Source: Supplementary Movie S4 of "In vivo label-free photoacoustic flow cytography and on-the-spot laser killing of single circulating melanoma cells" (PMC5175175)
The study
The authors build a dual-wavelength photoacoustic (PA) flow imaging system to look for circulating melanoma cells (CTCs) without labels, coupled to a therapy laser that a detected signal can trigger. Imaging pulses are at 532 nm (absorbed by haemoglobin and melanin) and 1064 nm (absorbed much more by melanin than haemoglobin).

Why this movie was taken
It belongs to a test outside the animal. Cultured mouse B16F10 melanoma cells mixed into bovine blood were pumped through a silicone tube (300 µm inner diameter) at about 80 µL/hr. Top: control, therapy laser off; yellow squares label CTCs. Bottom: therapy laser on (1064 nm, 50 µm focal spot, at most one shot per ms); filled yellow circles illustrate PA signals from therapy laser shots. Images fuse the PA signals of the imaging and therapy lasers; colour runs from black through red to white with normalised PA amplitude. 8 volumes per second; the progress bar spans 15 s. Scale bar 50 µm.

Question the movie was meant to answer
What signals appear in the flowing blood with the therapy laser off or on, and where and when do laser shots fall relative to the cells?

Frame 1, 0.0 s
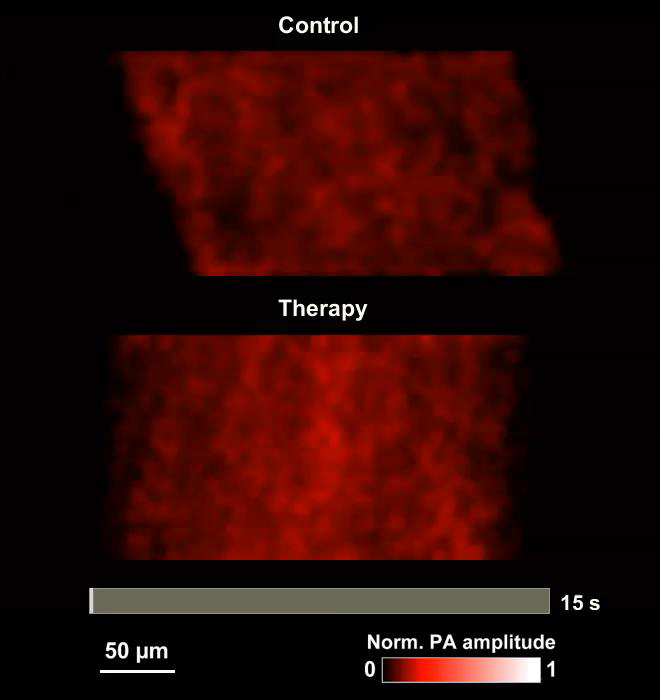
Bovine red cells fill two stretches of silicone tube standing in for a blood vessel, carrying sparse B16F10 mouse melanoma cells that play the part of circulating tumour cells. Contrast comes from the cells' own pigments: haemoglobin in red cells, or melanin packed in melanosomes, absorbs a laser pulse, warms and expands slightly, and emits ultrasound. Both pigments absorb at 532 nm, but melanin absorbs far more than haemoglobin at 1064 nm, so a melanoma cell should stand out from the blood. The same selectivity underlies the therapy: a strong 1064 nm pulse should heat melanosomes while largely sparing red cells, and in other work such heating can form vapour bubbles that rupture the cell. The movie tests whether shots land on passing cells. At this pump rate mean flow is about 0.3 mm/s, so a cell should cross the roughly 150 µm field in about half a second, only a few volumes.

At the start, both tubes hold apparently only blood: haemoglobin gives a low, mottled signal from wall to wall, somewhat stronger mid-tube in the therapy run, probably from uneven illumination or focus. The mottling probably reflects red-cell packing plus acoustic speckle, not single cells. No melanoma cell is marked, and no therapy shot appears.

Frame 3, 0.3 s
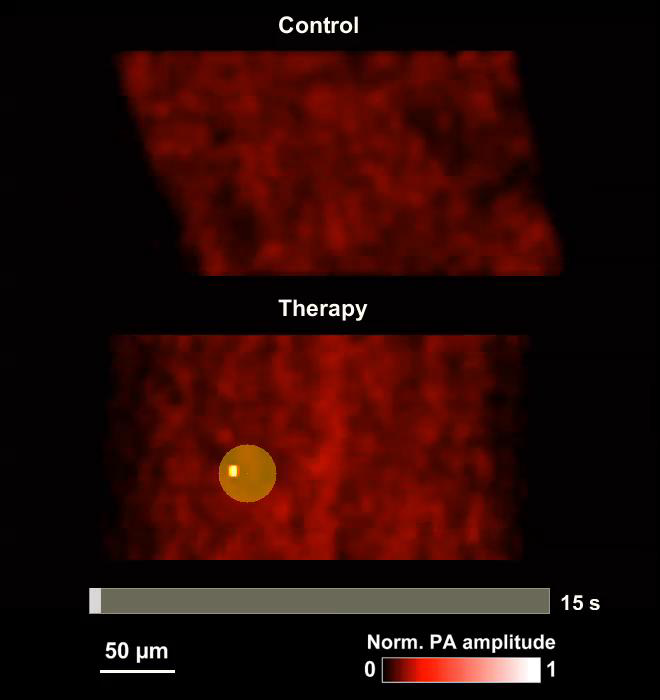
In the therapy tube, the laser now fires on what are probably two melanin-bearing melanoma cells, one per volume, while the control tube still carries only blood with no marked cell. Each marked shot contains a compact signal a few micrometres across, far stronger than the surrounding haemoglobin, as expected if densely packed melanosomes absorb the 1064 nm pulse and expand.

The second signal lies about 30 µm farther along the tube and about 30 µm to one side. Flow could carry a cell roughly that far along in one volume, but smooth laminar flow should not push it so far sideways, so these are more likely different cells than one cell hit twice. The brighter second signal may reflect more melanin or better overlap with the beam.

The blood between shots keeps its low, shifting mottling with no obvious lasting change. A strong signal shows absorption, not death: nothing here shows whether either cell ruptured.

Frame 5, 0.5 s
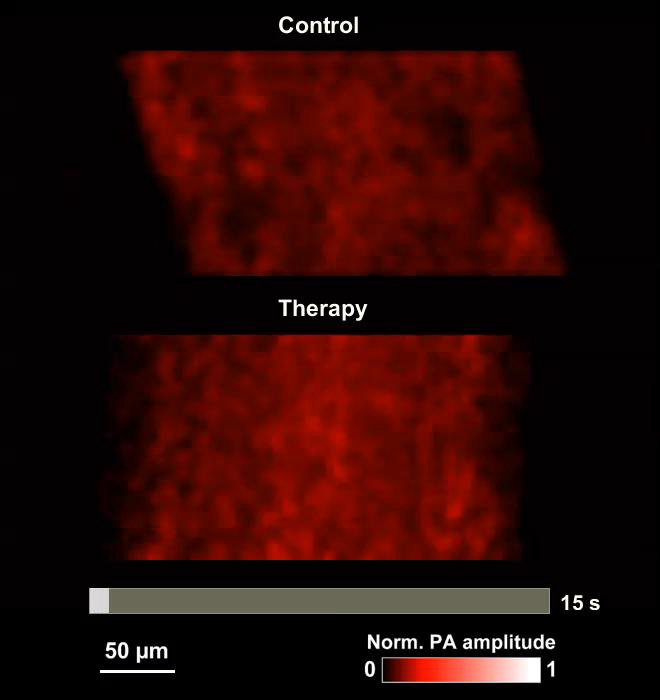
The therapy laser hits what is probably a third melanoma cell, about 80 µm across the tube and 50 µm along it from the previous shot, then stays silent in the next volume. Laminar flow mainly carries cells along the tube, so so large a sideways jump in about 0.13 s argues strongly for separate cells. The latest hit again gives a compact, intense signal, as expected from melanin. Both hits sit about 9 µm off-centre toward the same wall, which reflects the instrument rather than the cell: either a fixed misalignment, or a constant delay between detection and shot while the scan moves on.

With no shot, the blood returns to its weak haemoglobin signal, so firing appears to follow individual cells rather than run continuously. The hit cell may have ruptured, flowed out or simply not triggered another shot; its absence cannot tell these apart.

The control still shows no marked cell. Its dim patch near one wall persists while mid-tube mottling changes, suggesting slow near-wall blood or uneven illumination.

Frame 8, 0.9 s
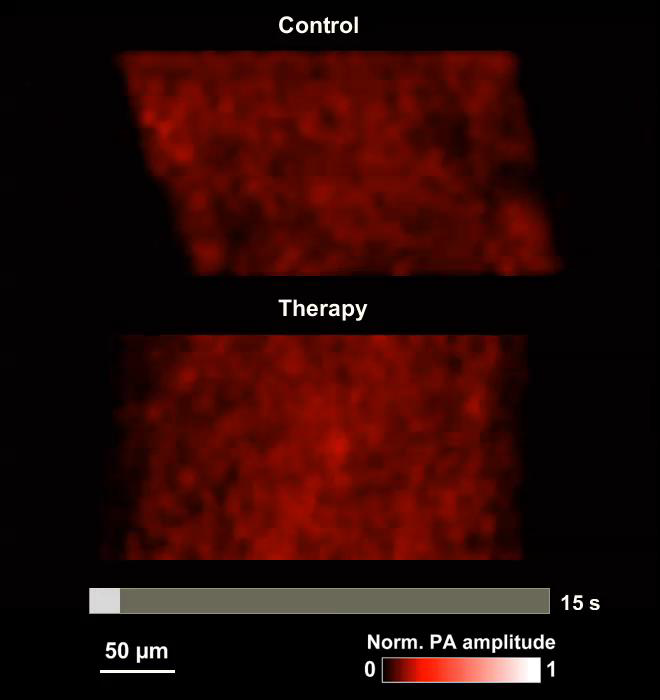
A melanoma cell passes through the control tube, giving the first marked signal there: at about 0.8 s a spot a few micrometres across, near the top of the amplitude scale, appears where blood enters or leaves the field, and by 0.9 s it is gone. With the therapy laser off, this signal must come from the imaging pulses, so the cell's melanin stands out from haemoglobin without a therapy shot.

The cell shows in only one volume. At the nominal flow it should move roughly 40–80 µm per volume and appear at least twice, so the scan probably missed it, red cells shaded it, or flow was faster than nominal. Disappearance here involves no laser damage, so a vanished signal in the therapy tube cannot by itself mean a killed cell.

The therapy tube carries only weakly absorbing blood and draws no visible shot, consistent with firing gated by detected cells. Its mottling differs from volume to volume, but no patch of it can be followed along the tube as moving red cells; the brighter mid-tube region stays, favouring a fixed optical cause.

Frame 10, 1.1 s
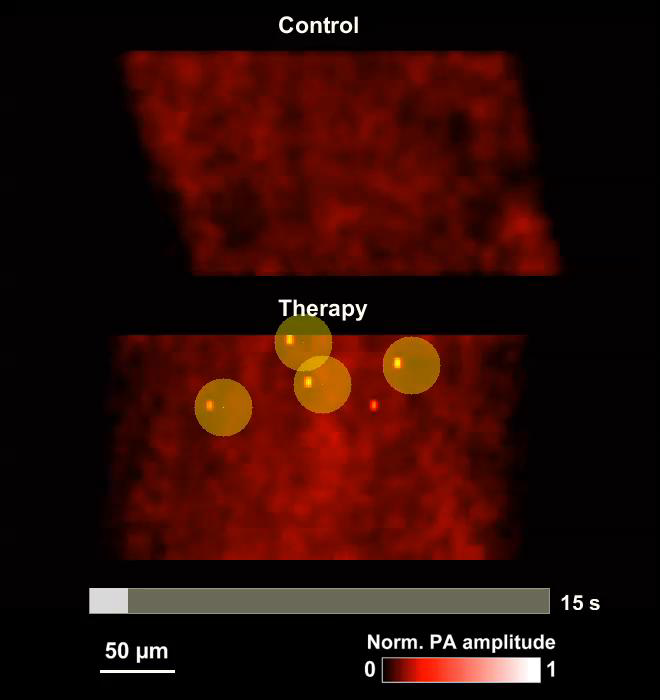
The therapy laser now fires four times within one volume, after five volumes with no shot (0.5–1.0 s), probably because several melanoma cells are in the field together, by chance or as a loose group. The hits spread about 125 µm across the tube, far wider than one cell (typically 10–20 µm), so several absorbers are likely. Two lie only about 30 µm apart, and their beam areas overlap, so a single drifting cell or small clump could have been hit twice. A fifth, weaker unmarked signal on the same scan line as one hit may be a less pigmented cell, or one met before the laser could fire again.

All the hits share nearly the same small size and the same sideways offset from their shot markers, as fixed misalignment or a constant trigger delay would give, and suggesting that sampling sets their apparent size. These may be the shots' own signals rather than independent images of cells, so false triggers on blood remain possible.

The haemoglobin mottling in the therapy tube is the same as at 0.0 s, so this backdrop appears to be replayed beneath the shots. It cannot show whether red cells are disturbed, and melanoma cell rupture remains untested. The control blood still carries no marked cell.

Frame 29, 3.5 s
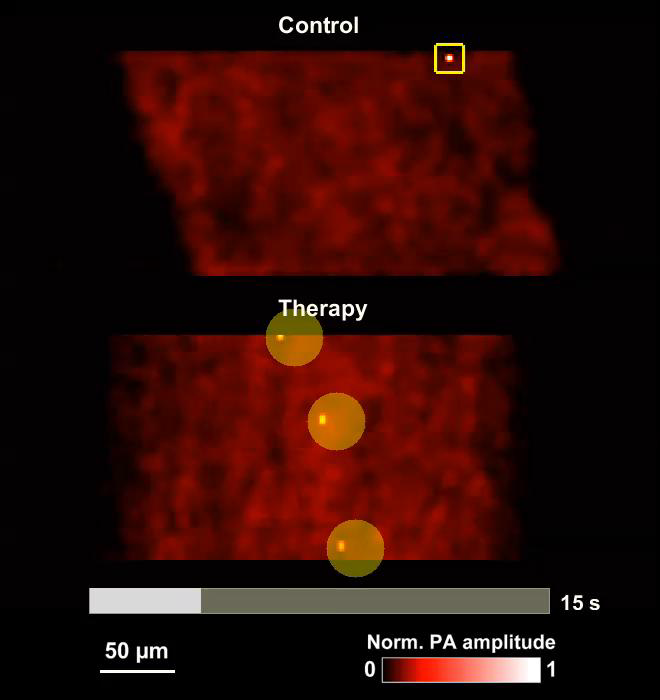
Melanoma cells keep arriving as scattered individuals or small groups. The therapy laser fires in five volumes between 1.4 and 2.1 s, pauses, fires singly in three volumes between about 2.6 and 3.0 s, then three times per volume at 3.4 and 3.5 s. The control tube shows one marked cell in each of eight volumes between 1.3 and 3.5 s, several of them at the same edge of the field, and none can be followed into the next volume. The last two differ by about 35 µm sideways but only a few micrometres along the flow, so they are probably different cells.

One pair of shots at 3.4 and 3.5 s lies nearly on one line along the therapy tube, about 33 µm apart, close to the expected flow speed. This could be one cell fired on twice, which would mean its melanin remained absorbing after the first shot, but separate cells would fit too.

Hits at 1.4 and 3.4 s are offset toward the opposite wall from their markers, by the same distance as the others. That counts against a fixed misalignment and favours a constant trigger delay during back-and-forth scanning. Melanoma cell death remains undemonstrated.

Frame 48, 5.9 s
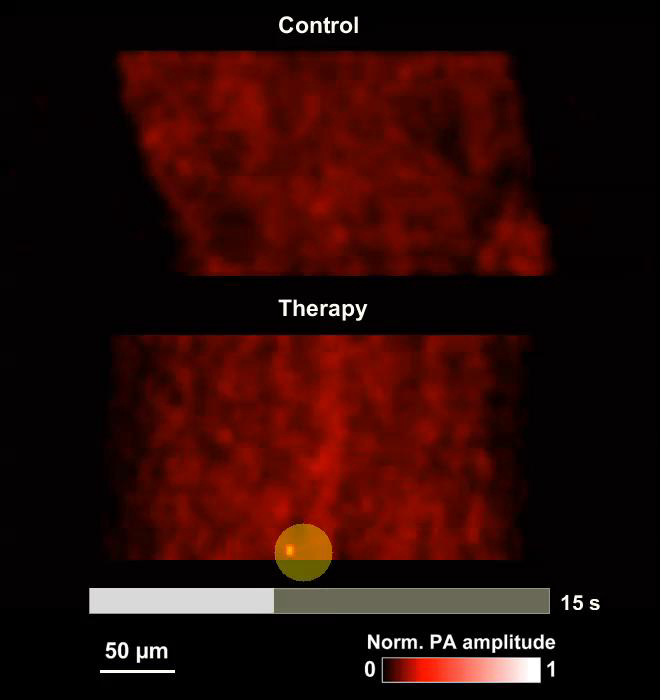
A melanoma cell can now be followed through the control tube: from 5.0 to 5.8 s its melanin signal advances about 37 µm along one line from the edge where it entered, roughly 0.05 mm/s. A signal on the same line at 4.9 s lay farther along, so it was probably another cell on the same streamline. My expected 40–80 µm per volume was therefore too fast for some cells: 532 nm light penetrates blood only shallowly, so imaging probably favours the slow layer beside the near wall. Most other control signals last a single volume.

In the therapy tube, shots come one to four per volume, with three at 4.2 and 4.5 s and four at 5.4 s, and silent volumes between them. Hits are not seen again downstream in the next volume, except that shots at 4.0 and 4.2 s fell about 13 µm apart and could be one cell hit twice. Laser rupture could explain the losses, but so could flow or missed detection, since control cells also vanish unshot. Hits lie on opposite sides of their markers within single volumes (4.2, 4.5, 5.4 and 5.7 s), strengthening the trigger-delay explanation.

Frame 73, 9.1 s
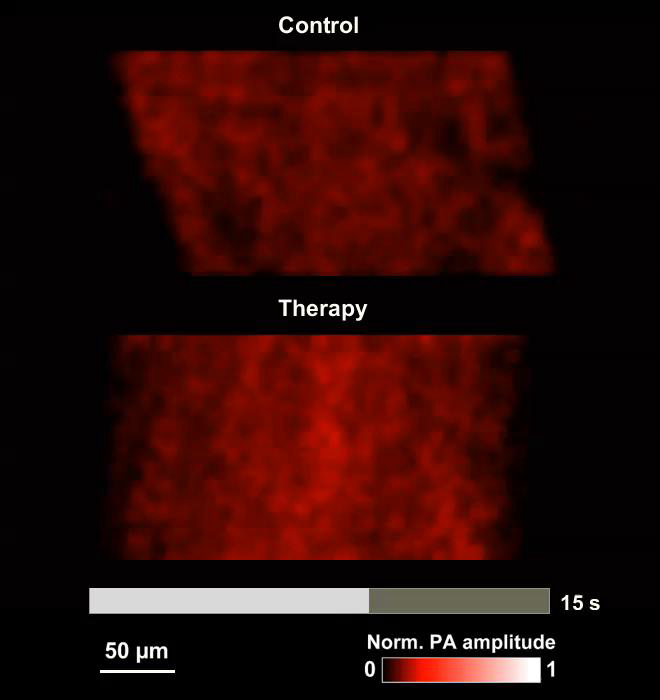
A melanoma cell or small clump now rides slowly through the control tube, marked in every volume for over a second. From 7.6 to 8.8 s its melanin signal moves about 95 µm from the entry edge along a line parallel to the walls, roughly 0.07 mm/s, a quarter of the nominal mean. For most of that time it is 7–11 µm wide, against 3–5 µm for most signals, which fits a whole cell or clump. It is probably in the slow layer near the wall. From 6.2 to 7.6 s, signals along nearly the same line advance another 65 µm at about 0.05 mm/s, probably the earlier slow cell reaching the far edge, with several dropouts. A fainter companion beside the bright cell shows at 7.9, 8.2 and 8.4 s but not between. The main signal is weaker at 8.8 s and then undetected inside the field, perhaps by rotating or leaving focus.

The therapy tube draws one or two shots in most volumes until 8.7 s, then none from 8.8 s. At 6.8 s two shots almost coincide around one signal, probably one cell or clump struck on neighbouring lines or pulses. No comparable slow track forms there. That fits hit cells losing compact melanin, but control signals also flicker out unshot, so rupture remains an inference.

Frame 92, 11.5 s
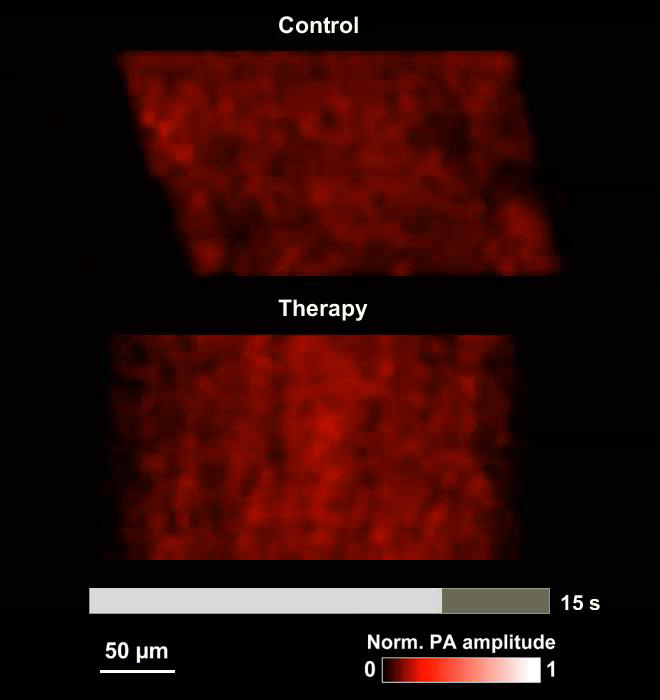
A second slow melanoma cell or small clump now crosses the control tube. From 10.5 to 11.3 s its signal advances about 35 µm, nearly parallel to the walls, or roughly 0.04 mm/s. That is slower than the previous tracked cell and again suggests the sluggish near-wall layer. It goes undetected at 11.1 s yet returns farther along at 11.2 s, so melanin signals can drop out without laser damage, perhaps through red-cell shading or rotation. The bright cell tracked before probably did the same: a signal at 9.2 s lies farther down its line, close to where its speed would have carried it. Other, briefer control signals are probably separate cells.

The therapy laser resumes at 9.2 s, firing in most volumes, with three shots at 9.2 and 11.0 s. At 10.5 s one shot area contains two signals about 13 µm apart along the scan line, the second brighter. The same spacing and order occurred at 2.1 and 5.4 s, so an instrument-timed second signal is at least as likely as neighbouring cells. The 11.2 s hit lies at the blood's margin, perhaps a cell near the wall or a false trigger. No hit forms a comparable slow track, which is consistent with laser damage but not proof of it. By 11.5 s neither tube shows a marked absorber.

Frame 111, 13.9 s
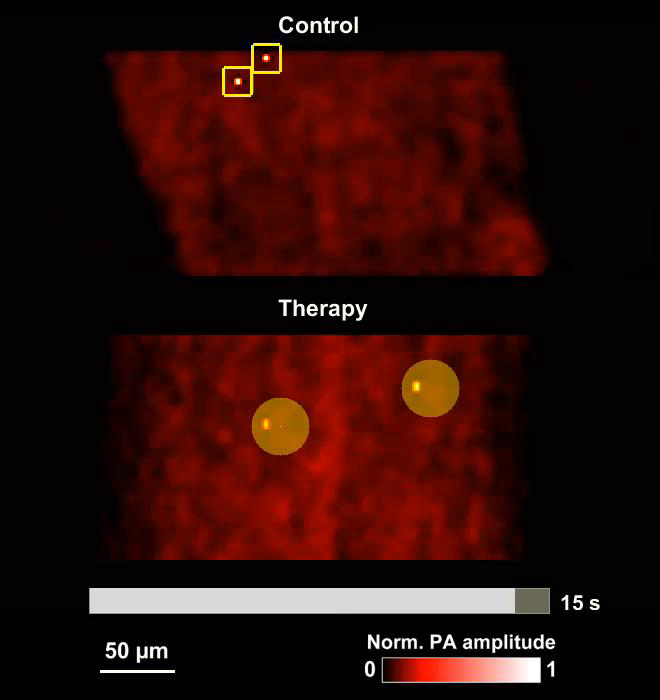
The therapy tube now receives a denser run of absorbers, probably melanoma cells, drawing shots in 12 of 14 volumes from 12.2 s. Two almost coincident shots overlap within one volume at 12.7 s, around one intense signal. They probably struck the same cell or clump on neighbouring scan lines, which would mean one shot did not necessarily abolish its absorption. Single or paired shots follow, with a silent volume at 13.6 s; the two hits at 13.9 s lie about 100 µm apart across the flow, so they are separate cells.

The slow control cell followed since 10.5 s probably continues: signals farther along its line at 11.6 and 12.0 s extend its path to about 57 µm at 0.04 mm/s. It is missed in several volumes between, without any shot. The control tube then seems empty until 13.2 s, shows single cells at 13.2 and 13.4 s, and marked pairs from 13.6 to 13.9 s. The positions in successive pairs differ mainly sideways or back toward the entry edge, so they are different cells rather than one moving downstream.

Again no shot signal is seen to drift on slowly in the therapy tube. Loss of absorption, faster flow or missed detection could each explain that, and cell death is still not shown.

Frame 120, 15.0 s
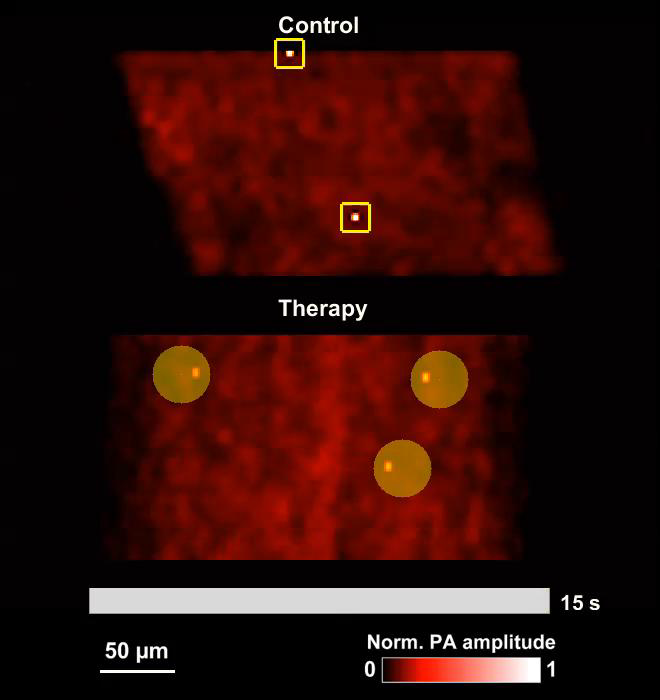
Melanoma cells keep arriving in both tubes to the end. In the control, one melanin signal can probably be followed from 14.1 to 14.4 s, advancing about 20 µm along the flow, or roughly 0.09 mm/s, as a cell in slow near-wall blood would. A probable companion trails about 30 µm behind it from 14.2 s at a similar speed. Both have left detection by 14.5 s, with no laser to blame. Other cells appear from 14.6 s.

In the therapy tube, shots come in pairs, then singly, then as three well-separated hits at 15.0 s, with silence at 14.2 and 14.9 s among other volumes. The hits at 14.1 s are not seen again at 14.2 s, but flow, dropout or rupture could explain that.

Over the whole movie the two tubes differ: about four in ten control signals are followed within three volumes by one farther down the same line, far more than chance would give, whereas shot signals are followed no more often than chance. Shot absorbers therefore do not persist as unshot cells do, as expected if the laser breaks them up. Unequal focus, depth or flow between the runs could also do this. Targeting of compact absorbers, probably melanoma cells, is supported; cell killing needs a separate viability or cell-count test.

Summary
Melanin-packed B16F10 melanoma cells are the strong absorbers in this model of circulating tumour cells. Flowing through bovine blood, they turn laser pulses into ultrasound that rises above the weaker haemoglobin signal. Marked control cells first appeared at 0.8 s and were present in 63 of 120 volumes. Several could be followed from the entry edge at only 0.04–0.09 mm/s (5.0–7.6, 7.6–8.8, 10.5–12.0 and 14.1–14.4 s), suggesting cells near the wall, while most others lasted one or two volumes.

Therapy shots began by 0.1 s: about 105 in 70 of the 120 volumes, usually one or two and at most four (1.1 and 5.4 s), with silent volumes between. This suggests that sporadic absorbers, probably melanoma cells, gate the firing.

The haemoglobin backdrop repeats almost exactly, every 1.1 s in the therapy tube and every 3.5 s in the control. It is therefore replayed beneath the cell signals and cannot show red cells flowing or unharmed.

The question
Partly answered. With the laser off, melanoma cells give compact, near-maximal signals over weak haemoglobin (3.5 and 15.0 s), often recurring farther downstream. With it on, intense signals lie inside the shot markers, scattered across the tube, and no clear slow track forms. Nearly every signal sits about 9 µm from its marker centre, always along the cross-tube direction but on either side, within the stated 25 µm beam radius. So constant a distance favours a fixed delay between detection and shot during back-and-forth scanning.

Because the therapy signals may be the shots' own, the movie cannot show independently that each target was a cell, reveal missed cells, or show killing or red-cell sparing.

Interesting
Shot absorbers seem not to persist. About 40% of control signals were followed within three volumes by another farther down the same line (38 of 89, about 10 expected by chance), but only 3 of about 110 in the therapy tube (about 2 expected). Loss of compact melanin after a shot would explain this; in other work laser-made nanobubbles mechanically destroy B16F10 cells [PMC3875961]. Moderate confidence, because focus, depth or flow may differ between runs; test by alternating laser-on and laser-off periods in one tube and staining the outflow for membrane damage.

Some control cells moved at 0.04–0.09 mm/s against a nominal mean of 0.3. In ideal parabolic flow that places them roughly 5–11 µm from the wall, about a cell radius, so they may be rolling or pushed outward by red cells, as simulations of tumour cells in microvessels suggest [PMC7928530]. Shallow 532 nm imaging could simply favour that layer. Moderate confidence; test with depth-resolved tracking at several flow rates and haematocrits.

A few melanoma cells may keep absorbing after a shot: two nearly coincident shots fell at 6.8 and again at 12.7 s, and possible repeat hits span 3.4–3.5 and 4.0–4.2 s. Melanosomes may survive or pass to fragments, or neighbouring cells were hit. Low confidence; test by imaging single cells before and after a shot with a membrane-integrity dye. The number of shots per volume varies no more than random arrival would give, so the apparent bursts do not show that cells travel in clumps.

